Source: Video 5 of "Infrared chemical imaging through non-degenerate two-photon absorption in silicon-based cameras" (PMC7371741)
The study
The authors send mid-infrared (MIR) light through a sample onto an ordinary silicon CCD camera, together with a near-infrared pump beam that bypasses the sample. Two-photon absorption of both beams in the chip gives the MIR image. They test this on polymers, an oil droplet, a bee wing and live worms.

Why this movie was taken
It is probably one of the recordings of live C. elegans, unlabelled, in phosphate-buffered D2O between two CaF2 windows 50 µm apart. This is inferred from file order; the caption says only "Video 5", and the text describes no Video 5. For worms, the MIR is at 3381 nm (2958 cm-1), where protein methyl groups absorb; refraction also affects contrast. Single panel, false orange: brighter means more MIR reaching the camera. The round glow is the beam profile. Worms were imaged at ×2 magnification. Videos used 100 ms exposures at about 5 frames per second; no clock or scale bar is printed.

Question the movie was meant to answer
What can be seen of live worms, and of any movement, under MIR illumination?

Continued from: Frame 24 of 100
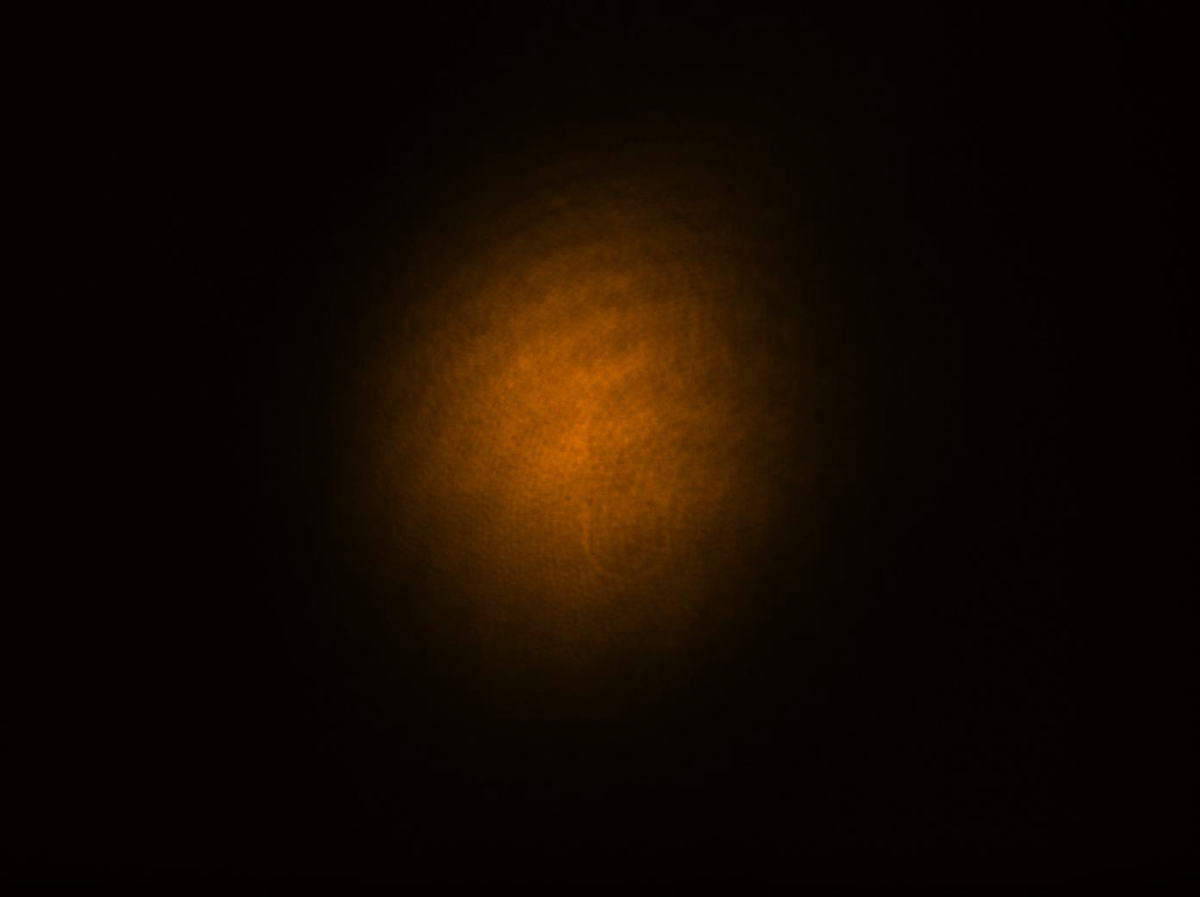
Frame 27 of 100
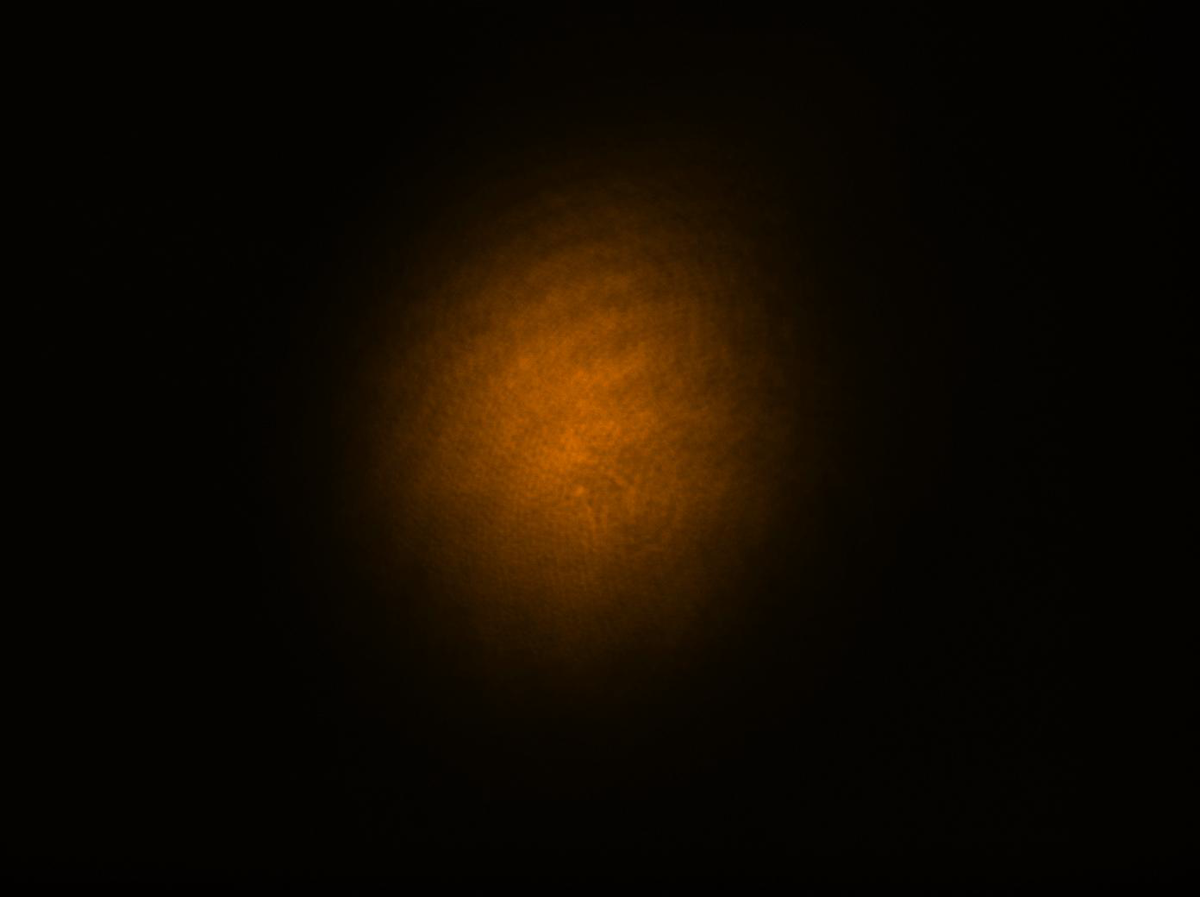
The worm slides its folded rear limb forward along its own body, turning the loop into a hairpin. Over about 0.6 s the two limbs come to lie nearly parallel, the trailing tip moves up beside the front half, and the leading end tilts over to the side of the fold. The bend itself has moved forward to a little behind the middle.

By the last step the trailing tip starts to hook outward, away from the fold, so muscle on the opposite side is probably taking over there. The small bright spot lies in the hollow of this new hook, where the rounded edge concentrates light, and the new curved lines are the facing edges of the two limbs. The U breaks up because the worm is reshaping itself, not because it is fading or rolling out of view.

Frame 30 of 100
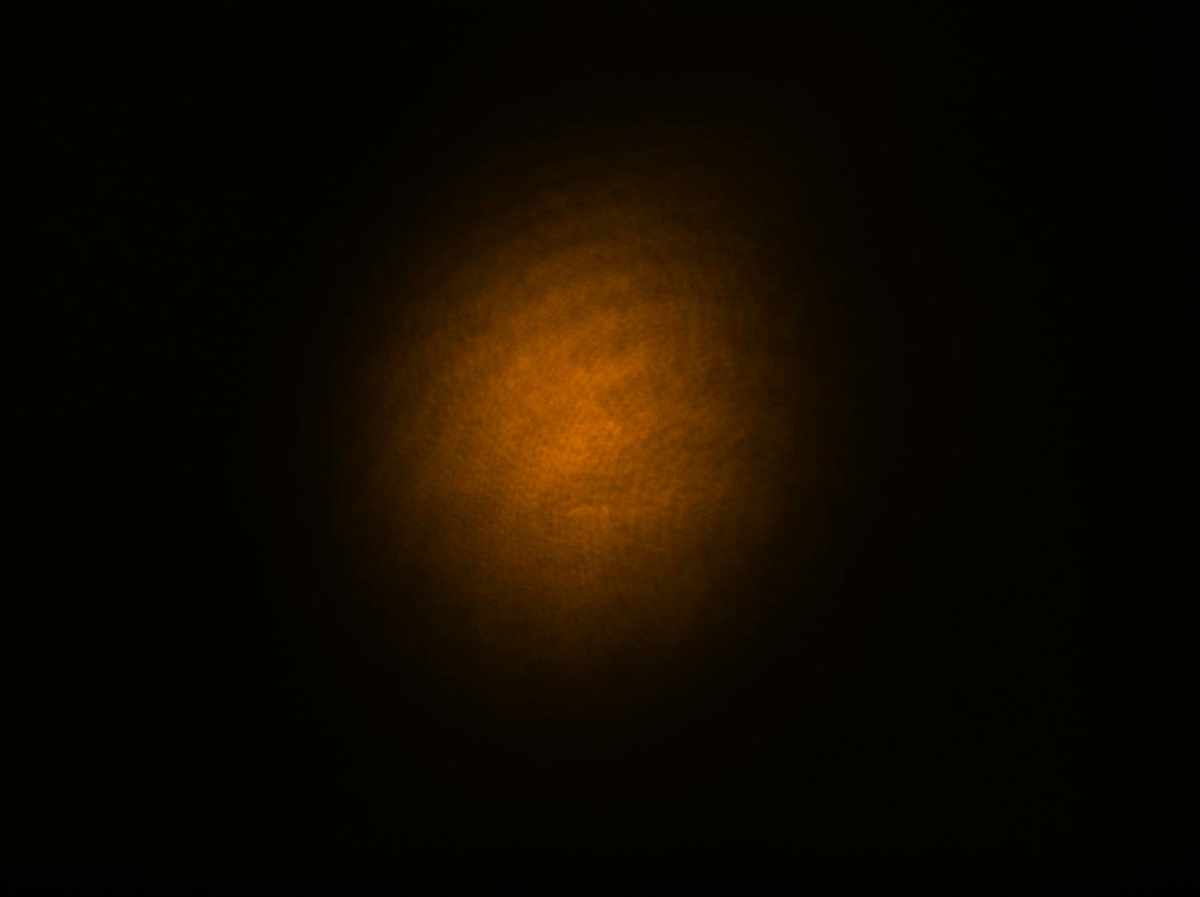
The worm unfolds its hairpin and bends its trailing end the other way, the first clear switch of side at that end. Over about 0.6 s the rear limb swings out from beside the front half until it lies nearly crosswise, and its tip curls opposite to the earlier loop. The main bend keeps moving forward and now sits near or just ahead of the middle.

The turning bright line is light concentrated along the hollow side of this rear limb, so its rotation follows the limb. Flexors on the new inner side have probably shortened as those of the former fold relaxed. This is one half of an undulation cycle, made slowly and with very deep curves. A small particle beneath the worm is uncovered as the limb lifts away; it is debris and does not swim.

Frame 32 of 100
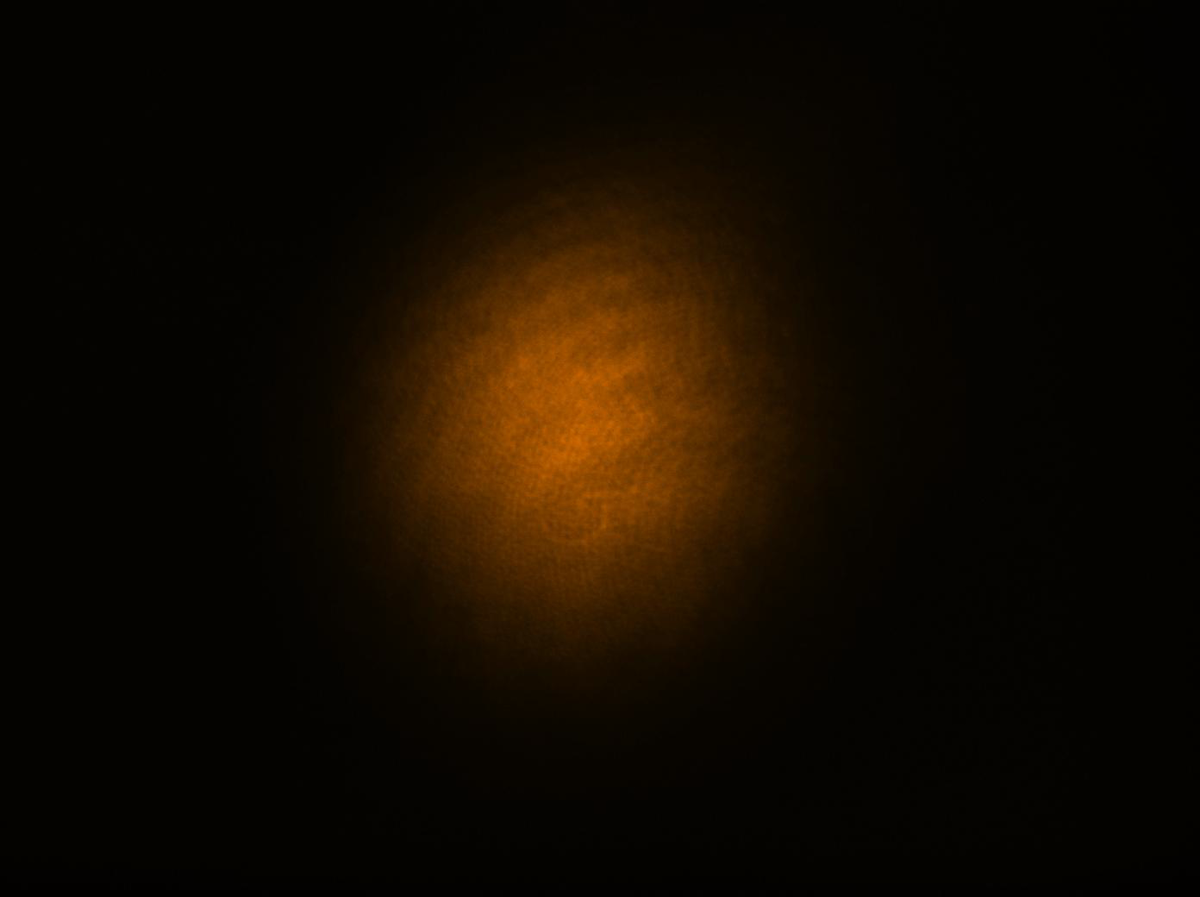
The worm tightens the new curl at its trailing end while its main bend moves on toward the leading end. Within about 0.4 s the rear tip turns inward to form a hook, and the bend ahead of it shifts to about two fifths of the body length from the leading end, leaving a broad S.

The ring by eye is this hook seen together with the crosswise middle of the body: the bowl is the outer edge of the curl, and the crosswise piece is the bright hollow between curl and body. Muscle on the inside of the hook has probably shortened, on the opposite side from the earlier loop. Alternating sides at the same end is what an undulating worm does, and neither steady turning in flow nor a rolling edge would explain it.

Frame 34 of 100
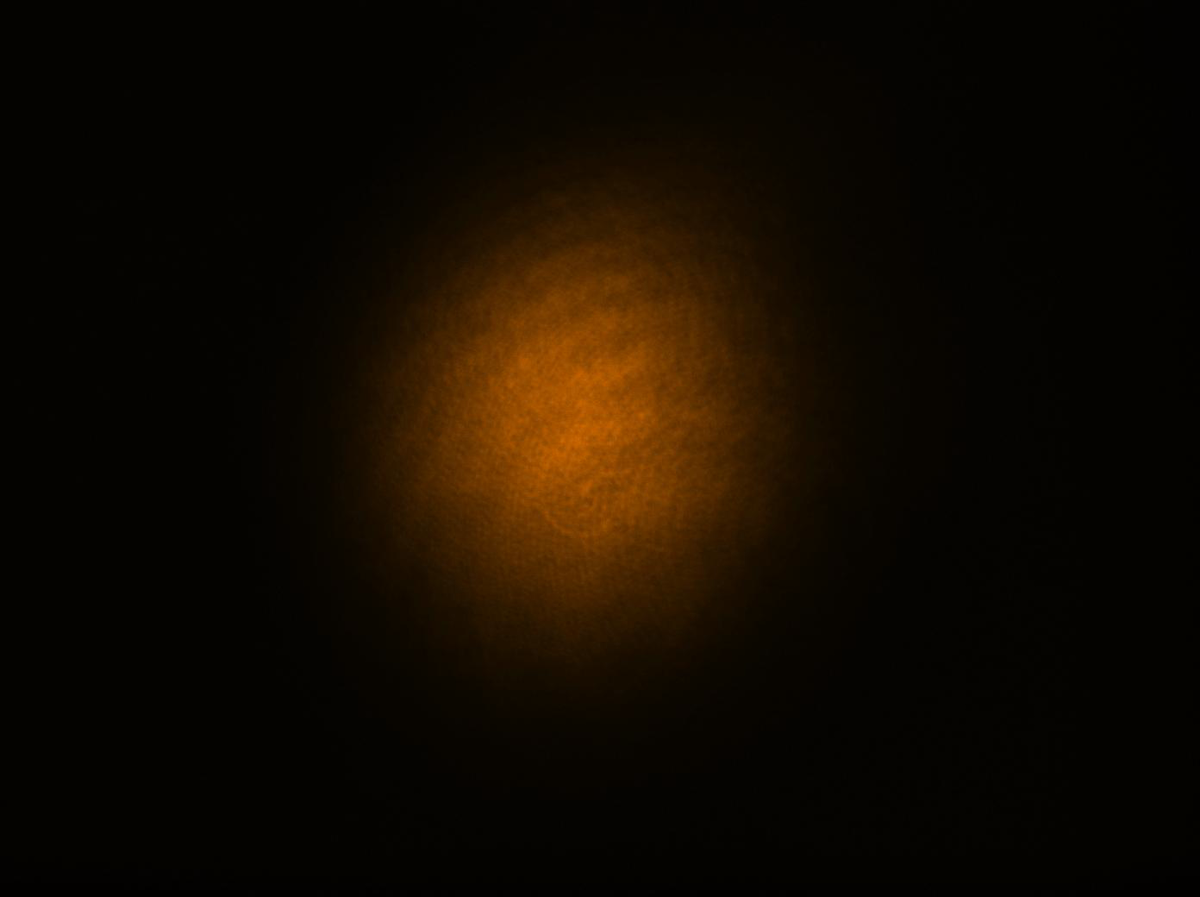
The worm deepens its rear curl into a loop while its front part straightens. Over about 0.4 s the trailing tip folds back toward the middle of the body, and the forward bend, now about a quarter of the way back, runs out toward the leading end, which swings outward.

The smooth bowl-shaped arc is the outer edge of this loop, and the bright spot and short strokes inside it are light concentrated in its hollow. The same body therefore holds one deep curve at the rear and a fading opposite curve at the front. The forward bend has taken almost 4 s to pass from the trailing end to here, which puts the undulation at only about one cycle in 4 to 5 s.

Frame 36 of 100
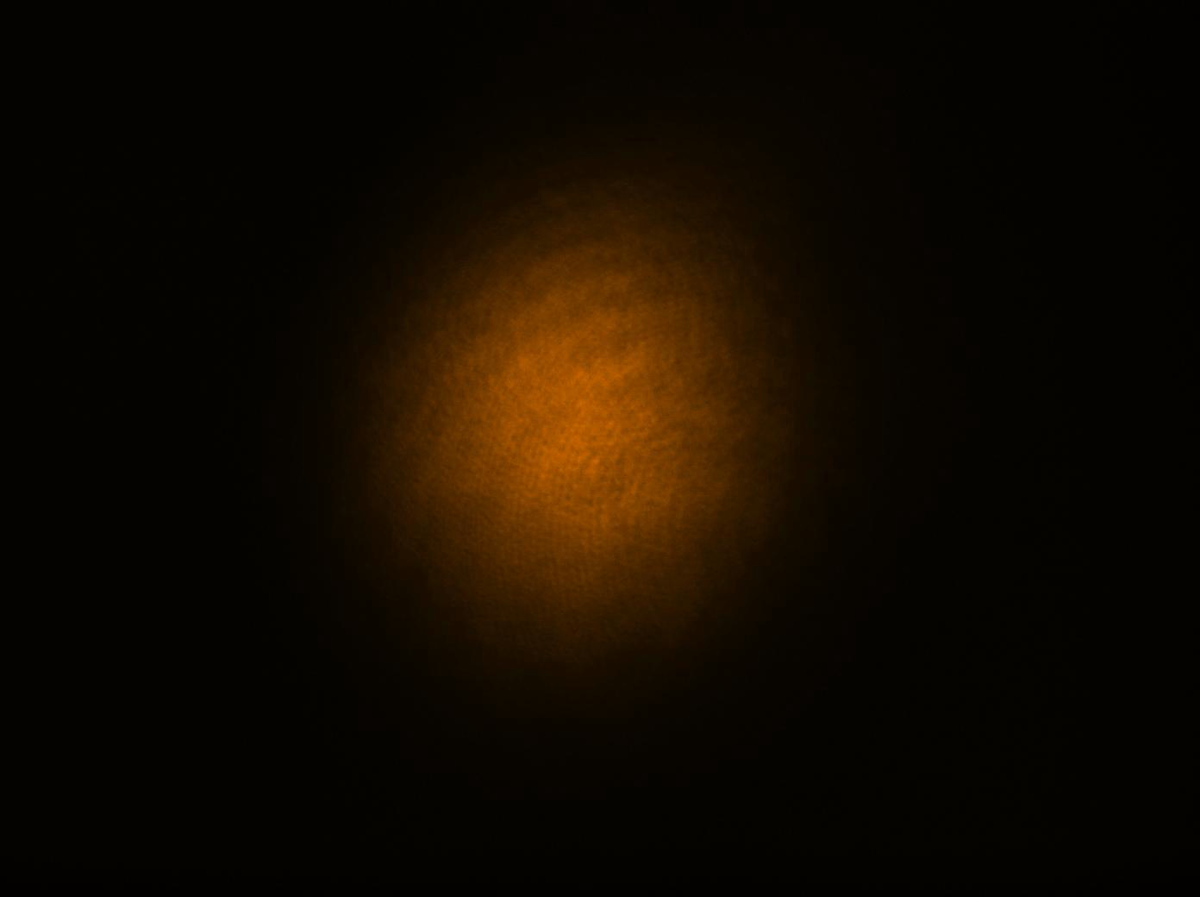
The worm straightens its front half and swings it nearly crosswise, while the loop at its trailing end closes on the body. Within about 0.4 s the last of the forward bend has run off the leading end, leaving one long, gently curved limb and one tight loop. Muscle along the front has probably evened out on the two sides, while the inner side of the loop stays shortened.

The bright arc seems to flatten and vanish only because the looped edges now lie closer to the bright part of the beam, where they stand out less. The whole body is still there, about 5% dimmer than its surroundings, so it has neither left nor lost its shape. Its posture is again deep enough to resemble an omega turn.

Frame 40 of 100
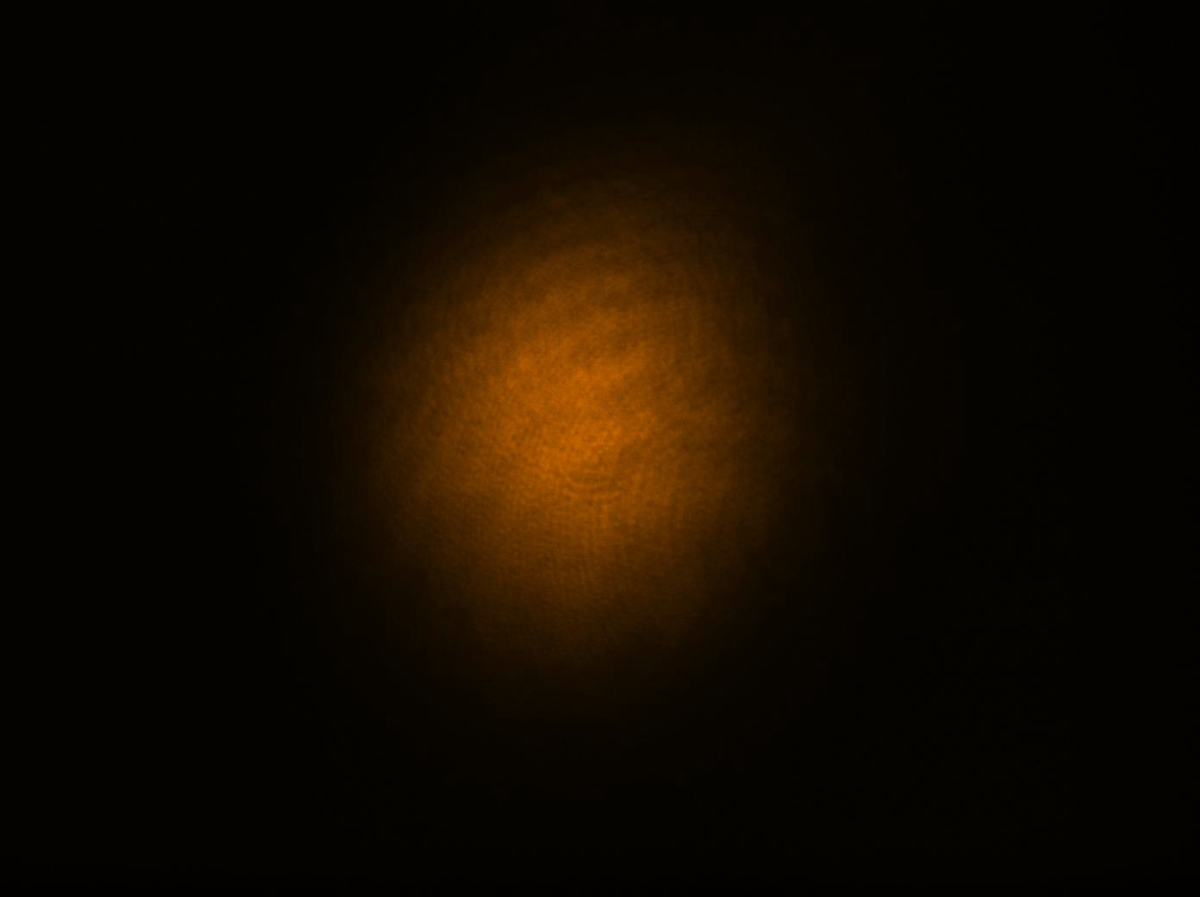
The worm curls up almost completely, then flicks its leading end open. For about 0.6 s both ends bend toward the same side: the trailing loop stays closed and the leading end hooks down toward it, so nearly the whole body is concave on one side. Muscle along that side has probably shortened from end to end. At the last step the leading end swings out, fast enough to blur within a single exposure, while the rear loop begins to open.

The dim patch is the coiled body, and the nested arcs are its edges and the fringes around them. That flick is the quickest movement so far. Until now bends had passed from the trailing end forward, and a movement that starts at the leading end may mark a change in how the wave is driven.

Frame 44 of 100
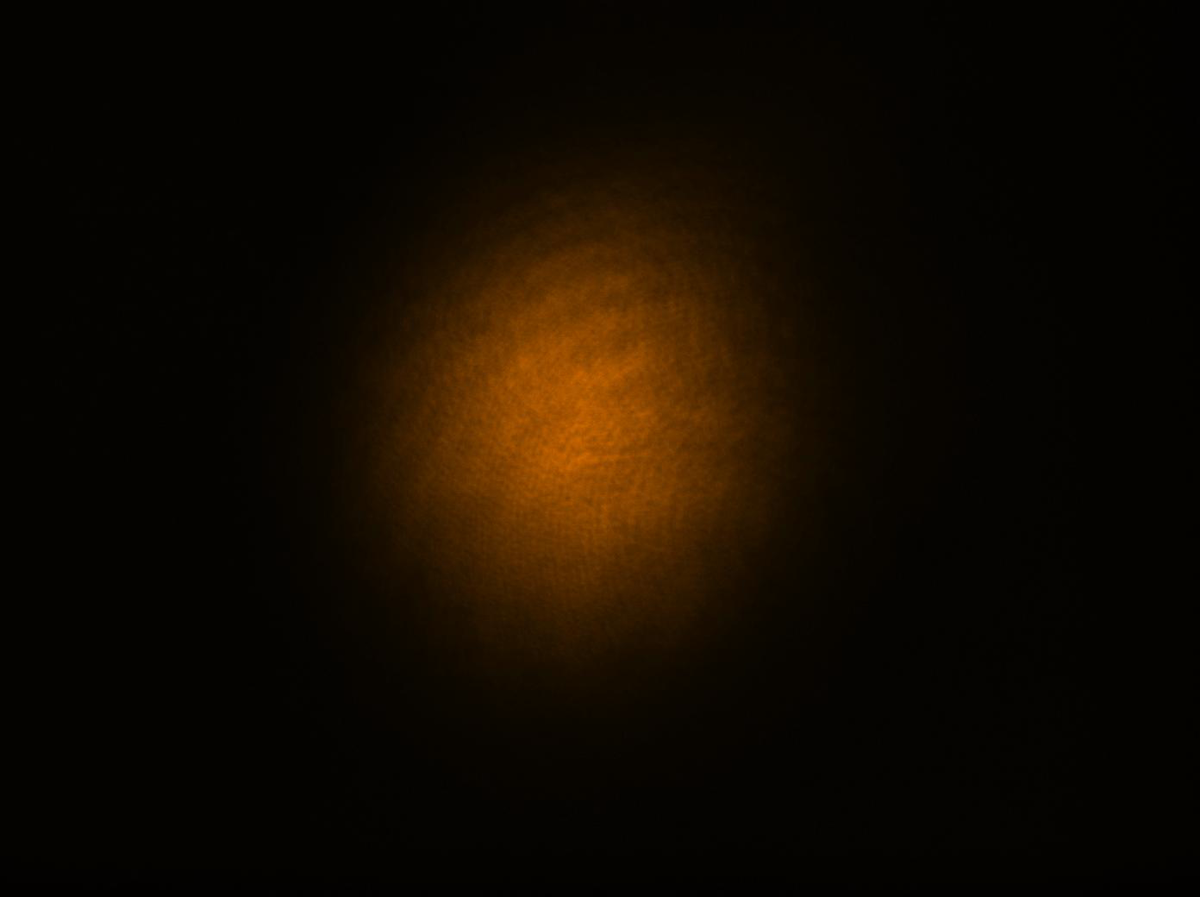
The worm uncoils and swims off, its bending wave now running the opposite way. Over about 0.8 s the rear loop opens and slips off the trailing end, while a new bend starts just behind the leading end and travels back to the middle. The deep smooth curve seen briefly is the opening rear loop, and the later straight lines are the edges of the crosswise rear half.

As the wave passes backward the worm moves steadily leading end first, by nearly a fifth of a body length, where earlier it hardly advanced. A wave running against the direction of travel is how undulating worms get thrust. Worms reverse their wave by switching between separate sets of motor neurons for forward and backward movement, so a change of motor state, forward to backward or the other way round, is the likely cause.

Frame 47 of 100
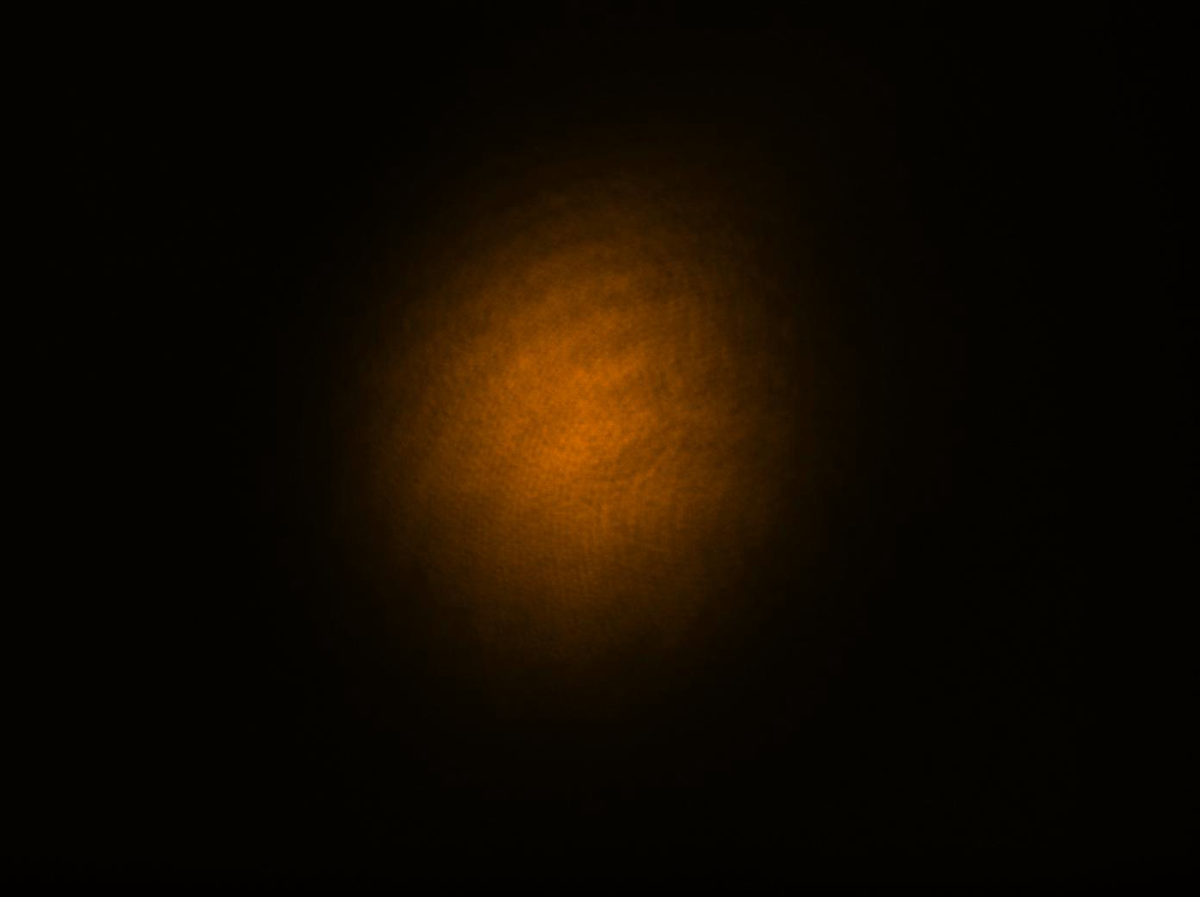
The worm keeps swimming leading end first, with its bend passing into the rear. Over about 0.6 s the main bend moves from just behind the middle to about three quarters of the way back, and the body ahead of it straightens. A new bend of the opposite sign has formed at the leading end, which hooks over to the other side.

The oblique darker strip and parallel lines are the trailing part of the body swinging round as the bend reaches it. Muscle has probably shortened on opposite sides at the two ends, in step with a wave that starts at the leading end. Several curves of alternating sign following each other this way confirm active undulation and leave no need for a roll or flow.

